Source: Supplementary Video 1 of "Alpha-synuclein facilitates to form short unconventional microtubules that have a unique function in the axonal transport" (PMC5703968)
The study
The authors ask what the synuclein proteins (alpha, beta and gamma) do in relation to microtubules and axonal transport, using cultured dorsal root ganglion (DRG) neurons, purified proteins and rat femoral nerve.

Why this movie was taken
It is the basic description of how wild-type synucleins behave in living axons. DRG neurons (probably mouse; the text supplied does not state the species for this movie) expressed one synuclein fused to the red fluorescent protein mCherry (mChe), delivered by lentivirus, and were imaged at 37 °C on an inverted microscope with an EM-CCD camera, 24-48 h after infection. The signal is shown in grey; brighter means more tagged protein. The clips appear to run one after another, with title cards: the first card reads mChe-α-synuclein and the last clip is labelled γSyn; a βSyn clip is expected between them. In the γSyn clip an arrow marks the soma side at left. Playback is 5x real speed; no clock is seen in the frames supplied. Scale bar 5 µm.

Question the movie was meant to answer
How is each tagged synuclein distributed along the axon, does that distribution change over time, and do the three proteins differ?

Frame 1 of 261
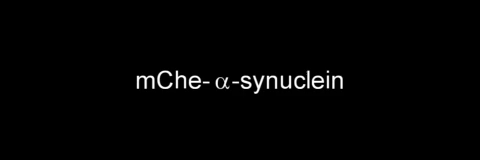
The system is the axon of a cultured sensory (DRG) neuron, a long cytoplasmic tube that makes almost no α-synuclein locally and must receive it from the soma. Parallel microtubules run along it, and in other work on axons these point mostly plus-end outward, so kinesins carry cargo toward the tip and dynein carries it back. Synucleins are small proteins, largely unfolded in solution, whose N-terminal repeats fold into a helix on curved, acidic membranes such as synaptic vesicles. Most synuclein is known to travel by slow axonal transport, with a minor fraction moving fast.

The mCherry tag therefore reports the summed pools of one synuclein: freely diffusing protein, which should fill the axon smoothly; protein riding on vesicles, which should appear as moving puncta; and protein held on microtubules or stationary membranes, which should persist in place. Diffusion alone would smooth out a local excess over a few micrometres within seconds, so any lasting or travelling enrichment would need binding, transport or a local change in axon volume. Lentiviral expression may also exceed normal levels.

No axon is visible yet: this frame is only the title card announcing α-synuclein, so the protein's distribution and behaviour remain unknown.

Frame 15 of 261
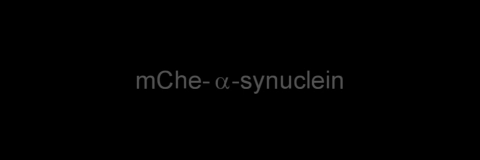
The axon and its α-synuclein have still not come into view: the title card is only fading out, so this interval says nothing about where the protein sits or how it moves, and the loss of brightness is an edit, not bleaching or loss of mCherry.

When the axon appears, the useful test will be whether α-synuclein fills it evenly, as a mostly soluble protein would, or gathers in patches, and whether any patches hold their place or travel. Because playback is five times real speed, a vesicle carried by fast motors at about 1 µm per second, typical of other axons, would cross the length of the 5 µm scale bar in roughly one second of movie. An enrichment that drifts much more slowly, or spreads as it goes, would point instead to transient binding, slow transport or a moving swelling of the axon.

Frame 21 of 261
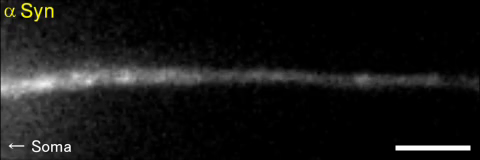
Α-Synuclein fills the axon continuously, as expected of a largely soluble protein, but not evenly. On top of the continuous signal it forms enrichments: a patch about 2 µm long nearest the soma, several smaller ones just beyond it, and a fainter spot of about 1 µm in the thin distal stretch. These could be α-synuclein held on clustered vesicles or on microtubules, or simply wider points of axon holding more cytoplasm. A single view cannot separate these, or show whether any patch moves.

The axon is also brighter toward the soma and dimmer away from it. Over these roughly 30 µm, diffusion should level a free protein within minutes, so the slope probably reflects mainly the axon's taper, from about 1.1 µm to 0.7 µm across at half brightness, rather than an advancing front of new protein. Out-of-focus light, probably from the nearby cell body, exaggerates the slope, since the surrounding background is also raised there.

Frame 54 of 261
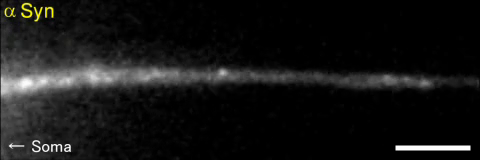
Part of the α-synuclein is being carried along the axon in both directions, while a persistent pool goes on filling it. A distal spot runs about 8 µm toward the soma (frames 22-33). From the soma side another runs outward by about 8 µm (25-32), to within a few micrometres of it. The two then overlap in mid-axon. One spot stays there within about a micrometre for some 12 frames, and one continues outward by another 6 µm or more (35-40), probably the outward cargo passing the one that had stopped. A further spot moves outward by about 4.6 µm in the proximal axon (36-41). The stopped cargo then resumes toward the soma, covering about 4 µm (46-54).

Compact spots crossing within one axon cannot be explained by diffusion or bulk flow. Kinesin and dynein pulling separate cargoes along microtubules would fit, with the mid-axon stop a pause. Vesicles carrying bound α-synuclein are the usual candidate, but protein complexes or short cytoskeletal pieces are possible. In the proximal axon one spot stays within roughly a micrometre and then fades, suggesting a tethered cargo. The axon's outline and overall slope barely change, so the moving spots are not wider points of axon.

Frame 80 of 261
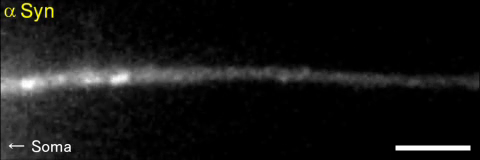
Α-Synuclein's strongest traffic now runs toward the soma, with fainter outward traffic alongside and a smooth fill throughout. The brightest spot enters from the distal end and moves inward in every frame from 59 to 80, about 23 µm in steps averaging 1.2 µm. In mid-axon it catches a slower spot going the same way. They overlap briefly, and two spots emerge with the brighter one ahead, so it probably overtook. Cargoes on the same axon therefore move at different speeds. A spot that had paused in mid-axon also runs about 8 µm inward.

Fainter spots go the other way: one moves outward by about 3 µm in mid-axon (59-62), and another probably covers nearly 8 µm in the distal stretch (71-78). Diffusion cannot keep spots compact over such distances. Dynein is the probable inward motor and kinesin the outward one. The inward cargoes could be endosomes or lysosomes, partly because mCherry survives in acidic compartments, but nothing here identifies them. The axon behind them returns to even signal, so the soluble pool is not swept along. The spot nearest the soma stays put, suggesting a tethered or paused cargo.

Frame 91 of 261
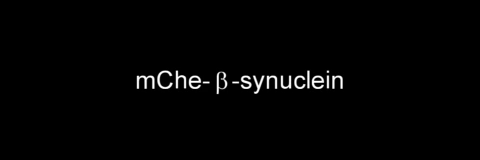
The α-synuclein recording has ended and the β-synuclein one is only announced, so no axon is in view and nothing new can be said about transport. The α-synuclein axon was last seen with its smooth fill intact and its bright spots gathered toward the soma, the distal stretch being nearly even.

β-Synuclein is a useful comparison because it keeps the N-terminal repeats that fold on membranes but lacks about 11 residues of the central hydrophobic stretch that drives α-synuclein to aggregate. If β-synuclein also forms compact spots travelling along the axon, that stretch is probably not needed for loading onto cargo. If it only fills the axon smoothly, weaker membrane binding or different sorting would be plausible. Each clip presumably shows a different neuron with its own expression level, so pattern and movement can be compared more safely than brightness.

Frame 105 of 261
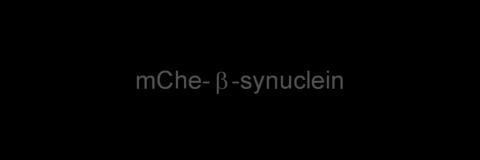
Β-Synuclein's axon has still not appeared. Only the title card fades, so this interval says nothing about how the protein is distributed or carried, and the dimming is an edit rather than loss of tagged protein.

For β-synuclein, the balance between pools will be as informative as direction. In other work it binds synaptic-type vesicles, generally less tightly than α-synuclein does. If that holds in this axon, a larger share should stay soluble, giving a smoother fill with fainter spots. Spots as compact and mobile as α-synuclein's would instead suggest that both proteins enter similar cargo, whether vesicles, endosomes or lysosomes, or protein complexes riding on or with microtubules.

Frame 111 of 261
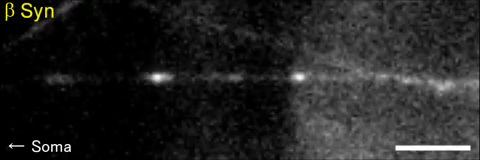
Β-Synuclein is also concentrated at discrete sites along its axon, which weakens my expectation of a smoother fill with fainter spots. Two bright enrichments, one nearly 2 µm long and one about 1 µm, lie about 9.5 µm apart, with weaker patches nearer the soma, between them and in the distal stretch. A thin, dim signal joins them, probably the soluble pool. Loading onto cargo or local membranes may therefore not need the hydrophobic residues that β-synuclein lacks.

The compact enrichments could be vesicles or other transported complexes carrying the protein. The longer, dimmer ones could be clusters of such cargo, protein held on microtubules, or slightly wider axon. One view shows no movement, so none is favoured yet. The background steps up abruptly partway along, probably from video processing, so proximal and distal fill cannot be compared.

The soma side is marked, so direction can be assigned once spots move.

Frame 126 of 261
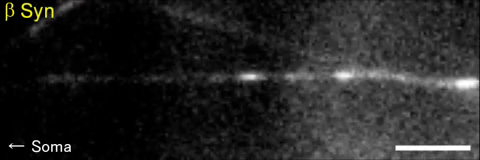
Β-Synuclein is being carried outward along the axon on separate cargoes, away from the soma. Three enrichments come from the soma side in succession: the first advances about 19 µm (112-126), a faint second about 12 µm (117-125), and the third, brightest one nearly 16 µm in only eight frames (118-126). The first stops for about three frames in mid-axon, then resumes, as a cargo might when its motors detach or meet an obstacle. As the interval ends, another bright enrichment enters from the distal end and starts toward the soma.

Kinesin pulling cargo toward microtubule plus ends is the probable outward mechanism. The longer, roughly 2 µm enrichment could be a tubular carrier, several cargoes together, or blur from motion. A thin fill persists, so a soluble pool probably remains.

The bright pair in the first image does not lead into the next one. It reproduces an arrangement reached only about 11 frames later, so that image is out of sequence and the pair did not disappear. Different cargoes cover similar distances at different rates, which argues against a shared flow and for separate sets of motors.

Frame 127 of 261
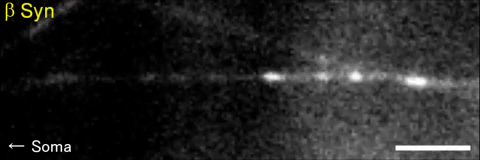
Β-Synuclein cargoes are still moving independently along the axon. The two brighter ones in mid-axon advance away from the soma by about 1.5 µm and 0.8 µm, in line with their earlier outward run, and a faint one between them shifts by a similar amount. Their unequal steps suggest that each is driven by its own set of motors, probably kinesins, rather than swept along by a shared flow.

The most distal enrichment, just over 1 µm long, goes the other way, about 3.4 µm closer to the soma in this single step. It had only just come in from the distal end and was already heading inward, so this is retrograde transport of a separate cargo, probably by dynein, rather than a reversal of one of the outward ones. A dim spot also lies just off the axon, on a thin second neurite that meets it obliquely, so some β-synuclein cargo may be taking another track.

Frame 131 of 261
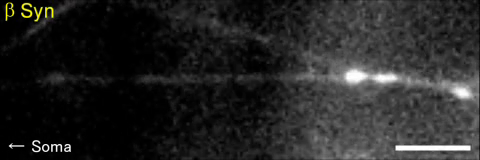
Β-Synuclein cargoes moving in opposite directions along the same stretch of axon now meet. The rearmost bright one runs outward by 4 to 5 µm until it overlaps the middle cargo, which had barely moved. The distal one keeps shifting toward the soma in successive views, by about 2 µm before joining them, which continues its retrograde run.

All three briefly form one enrichment about 2.6 µm long, which then resolves into two about 2 µm apart. That argues against lasting fusion of everything present: probably separate cargoes, some driven by kinesin and others by dynein, passed or paused beside each other, too close to resolve. Identities are lost in the overlap, so none can be said to have reversed. Another bright enrichment appears at the distal end; it may have arrived from farther out, or be a cargo that left the group quickly.

Meanwhile the dim spot on the second neurite moves about 4 µm along it, obliquely away from the axon and toward the soma side, so this process carries β-synuclein traffic of its own. The thin axonal fill persists.

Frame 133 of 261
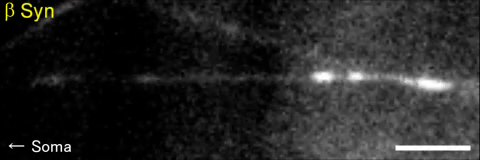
Β-Synuclein cargoes are separating in opposite directions after their overlap and then meeting others. The two enrichments left by the overlap become three: one moves outward by about 1.4 µm, while the most proximal one heads back toward the soma, slowly and then faster, covering about 2.2 µm in all. A faint signal left between them is followed by a compact spot, also closer to the soma, probably the same cargo. The group therefore still contained several cargoes too close to resolve, which strengthens the case against lasting fusion.

The distal enrichment also moves inward, supporting my earlier option that it arrived from farther out. It and the outward-moving one close the gap and end as a single elongated enrichment about 2.3 µm long, probably another overlap. Opposite movements within a few micrometres rule out bulk flow as the main driver and fit kinesin and dynein working on separate vesicles. Whether any cargo reversed cannot be told.

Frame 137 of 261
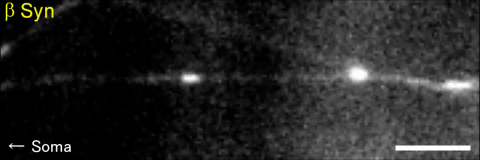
A β-synuclein cargo now makes a sustained run toward the soma: the most proximal bright one advances in every view, about 9 µm in all, in steps of roughly 2 to 3 µm. It stays compact and far from any similar spot, so the matching is secure. This is the clearest retrograde β-synuclein transport so far, and dynein is the probable motor.

The cargo behind it stays within about 0.4 µm throughout, so motion is not imposed by the axon as a whole; it is probably tethered, paused or caught between opposing motors. The elongated distal enrichment splits, confirming that it was an overlap. One part moves about 3.6 µm toward the soma until it reaches the stationary cargo, where a single brighter, rounder spot forms. This is probably summed signal from two vesicles, though docking or fusion is possible. The other part creeps outward, then advances faster at the end.

The thin fill persists, consistent with a soluble pool remaining alongside the transported one.

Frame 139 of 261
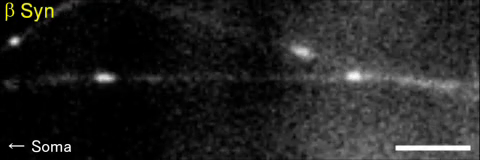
The overlapping β-synuclein cargoes part again, and one leaves along the second neurite, so the bright spot was probably summed signal rather than fusion. One cargo stays within about 0.3 µm on the axon, while the other runs obliquely away from it, covering about 4 µm toward the soma side and ending about 1.6 µm off the axon. A dimmer spot had already gone along this same process, so the site where the two meet probably offers cargoes a choice of microtubule tracks. Whether the process is a branch or a crossing neurite cannot be seen, so some cargoes that seem to meet here may be in separate processes, and motor direction on the second is uncertain.

On the main axon, the retrograde cargo runs another 5.6 µm or so, still compact, while the distal enrichment moves outward and leaves view. In another neurite near the soma side, a spot advances under 1 µm and then stops.

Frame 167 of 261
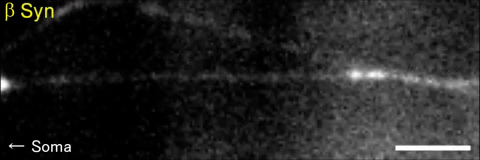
Β-Synuclein traffic continues both ways and repeatedly meets at one site, where a bright cargo lingers. The retrograde cargo runs another 6 µm or so, then stays near the soma-side limit for about 10 frames before leaving view. While it is still there, a fainter, compact cargo starts outward beside it (about 146) and covers about 20 µm by 162, as expected of kinesin-driven transport. From the distal end another runs about 6.5 µm toward the soma (151-158) and joins the lingering cargo. That one is not fixed: it drifts about 2 µm outward and back, as opposing motors or a loose tether might allow.

A pair about 1.5 µm apart then occupies the site. Its members could be the lingering cargo and either new arrival, since identities are lost in the overlaps.

The diverted cargo goes almost 10 µm farther along the second neurite and leaves view. A dimmer spot then leaves the site by the same route and covers about 12 µm (160-167). Both head toward the soma side, so this process is a regular route. A thin β-synuclein signal shows its course, which may arch round to join the other neurite near the soma side; whether it branches from or crosses this axon is unresolved.

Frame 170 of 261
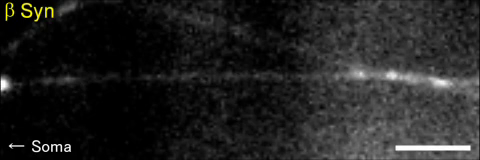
Β-Synuclein cargoes now leave the site of the stationary cargo and run outward one after another. The leading member of the pair advances about 4.4 µm, with steps shrinking from roughly 2 to 1 µm. Behind it, a single bright spot barely moves at first, then resolves into two: one follows outward by about 1 µm per view, while a dimmer one stays. That drop in brightness suggests the spot briefly held two cargoes too close to resolve. Kinesin probably drives both departures, and the later start of the second fits separate motor engagement, although a held cargo may instead have been released as another took its place.

The second neurite briefly shows as a thin oblique streak, about 3 µm long, running into the axon here, possibly a fast or tubular carrier. This supports a branch or crossing at this site, where microtubule tracks meeting could make cargoes pause. Another bright spot, at the soma-side limit, stays in place throughout.

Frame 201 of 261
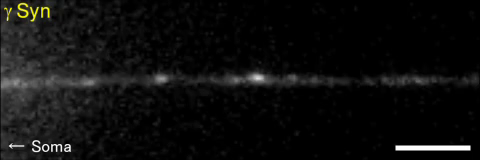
Γ-Synuclein, now in view in a different axon, shares the pattern of the other two: a thin fill along the whole visible length, with discrete enrichments on it. The brightest, about 1 µm long, lies in mid-axon with a fainter companion just on its soma side. Two more sit roughly 6 and 11 µm closer to the soma, and the distal stretch carries only weak, uneven signal. The continuous fill probably reflects soluble protein, and the compact spots probably vesicles, although local binding to microtubules or held membranes remains possible.

In other work, sensory neurons make abundant γ-synuclein of their own, so untagged protein may compete for the same binding sites and dim the tagged spots. That these spots still stand out suggests that cargo association is common to all three synucleins. One view shows no movement, so transport and its direction remain open, and brightness cannot be compared with the β-synuclein axon.

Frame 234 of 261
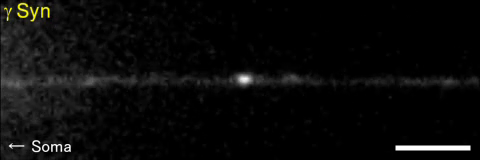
Γ-Synuclein is likewise carried in both directions, while other enrichments hold their place on the axon. A compact spot runs about 10.5 µm toward the soma (201-224) until it leaves view, and an outward spot crosses it in the proximal axon. That one advances about 7 µm in a stop-and-go way (203-231), pausing twice, until it nears the bright mid-axon enrichment. Another waits about eight frames, then runs outward by 6 µm or more in steps of over 1 µm (217-222) to the same enrichment. Kinesin on the outward cargoes and dynein on the inward one are the probable motors, with the pauses suggesting intermittent engagement.

In the distal stretch a faint spot moves inward by about 5.6 µm (219-227). From there one runs outward by nearly 9 µm (227-232), either a reversal or two cargoes passing.

The bright mid-axon enrichment shifts back and forth within about 1 µm, and a fainter one 2 to 3 µm farther out also stays. A tether, opposing motors or local microtubule binding could hold them. The bright one lengthens as the outward cargo reaches it (222-223), then becomes compact again, so the site probably gathers passing cargo. The thin fill persists, so all three synucleins show a continuous pool plus mobile and held enrichments.

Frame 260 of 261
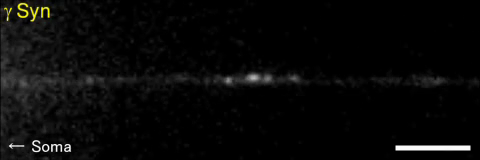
Γ-Synuclein cargoes both arrive at and leave the held mid-axon enrichment. One leaves it toward the soma: the enrichment dims while a spot separates and moves about 3 µm inward (238-240), then stops. From the soma side a fainter, compact cargo runs outward in nearly every frame, covering about 11 µm (235-245) in steps near 1 µm, until it comes close to this stopped spot, where the two can no longer be separated. This is sustained anterograde γ-synuclein transport, probably by kinesin.

The stopped spot holds for about 15 frames, then moves outward by about 1.5 µm at the end. The bright enrichment resolves into two cargoes about 1 µm apart, which shift outward together by about 1 µm, so it held several cargoes. Another spot, less than 2 µm beyond them, stays put, so the whole axon is not moving. Intermittent kinesin pulling is plausible, but the shared shift could also come from local microtubule movement.

The thin fill persists, so all three proteins share a lasting, probably soluble pool plus cargoes moving both ways and pausing at particular sites. Single axons cannot make any difference in run length or rate a protein difference.

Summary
Synucleins are small proteins that can stay dissolved in axonal cytoplasm or join other structures, and in these three axons each appears in both kinds of pool. A thin continuous fill, probably soluble protein, persists while compact enrichments move or stay on top of it. Times are frame numbers, since no clock is shown.

α-Synuclein spots run both ways and cross: outward by about 8 µm (frames 25-32) and 6 µm (35-40), toward the soma by about 8 µm (22-33) and then 23 µm (59-80), with a pause in mid-axon (34-45). β-Synuclein cargoes run outward 12-19 µm (112-126), meet inward ones, overlap and separate (125-137), and one makes a sustained retrograde run of over 20 µm (132-141). At least three spots leave along a second neurite (127-135, 138-145, 160-167), while a bright cargo lingers where it meets the axon. γ-Synuclein runs about 10.5 µm toward the soma (201-224) and outward by about 6 to 11 µm (203-231, 217-222, 227-232, 235-245), while a mid-axon enrichment receives and releases cargo.

Kinesin and dynein would explain the long directed runs, but neither motor nor cargo is labelled here.

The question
The movie answers most of it. Each synuclein is distributed as a continuous fill with discrete enrichments, and this distribution changes over time for all three: spots travel, pause, overlap and separate while the fill remains. Transport in both directions is visible for all three proteins. The first β-synuclein image (111) is out of sequence and should not be read as the start.

The shared pattern is well supported within these axons. Differences between proteins are not established. β-Synuclein's runs cover more distance per frame here, and one γ-synuclein cargo was slow and halting, but there is one short clip of each, with unknown expression levels, and identities are lost where spots overlap.

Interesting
1. β-Synuclein cargoes pause where a second neurite meets the axon, and three spots leave along it (127-167). Meeting microtubule tracks may hold or sort cargo. I am fairly sure of the pausing and diversion, unsure whether this is a branch or a crossing. Labelled microtubules and membrane, with kymographs from many such sites, would test it.

2. A held γ-synuclein enrichment receives outward cargoes, releases one toward the soma and later resolves into two that shift outward together, while a spot less than 2 µm beyond stays put (217-260). It may be a stopping site, and the shared shift could be local microtubule movement. Confidence is moderate for the first, low for the second. Photobleached marks on labelled tubulin, imaged with γ-synuclein, would show whether both move together.

3. The moving spots need not be vesicles. In the same study's three-colour movie, α-synuclein spots run outward together with βIII-tubulin and a dynein intermediate chain, so some may be complexes containing tubulin or short microtubules, with dynein itself as cargo. In its mutant clips, S129E, A30P and E46K show few or no long runs, so the tag alone probably does not cause them, although those axons were viewed near the soma. Whether the spots in the present movie are the same structures is a guess. Co-imaging each synuclein with tubulin and with vesicle and lysosome markers, plus mCherry alone, would separate these.

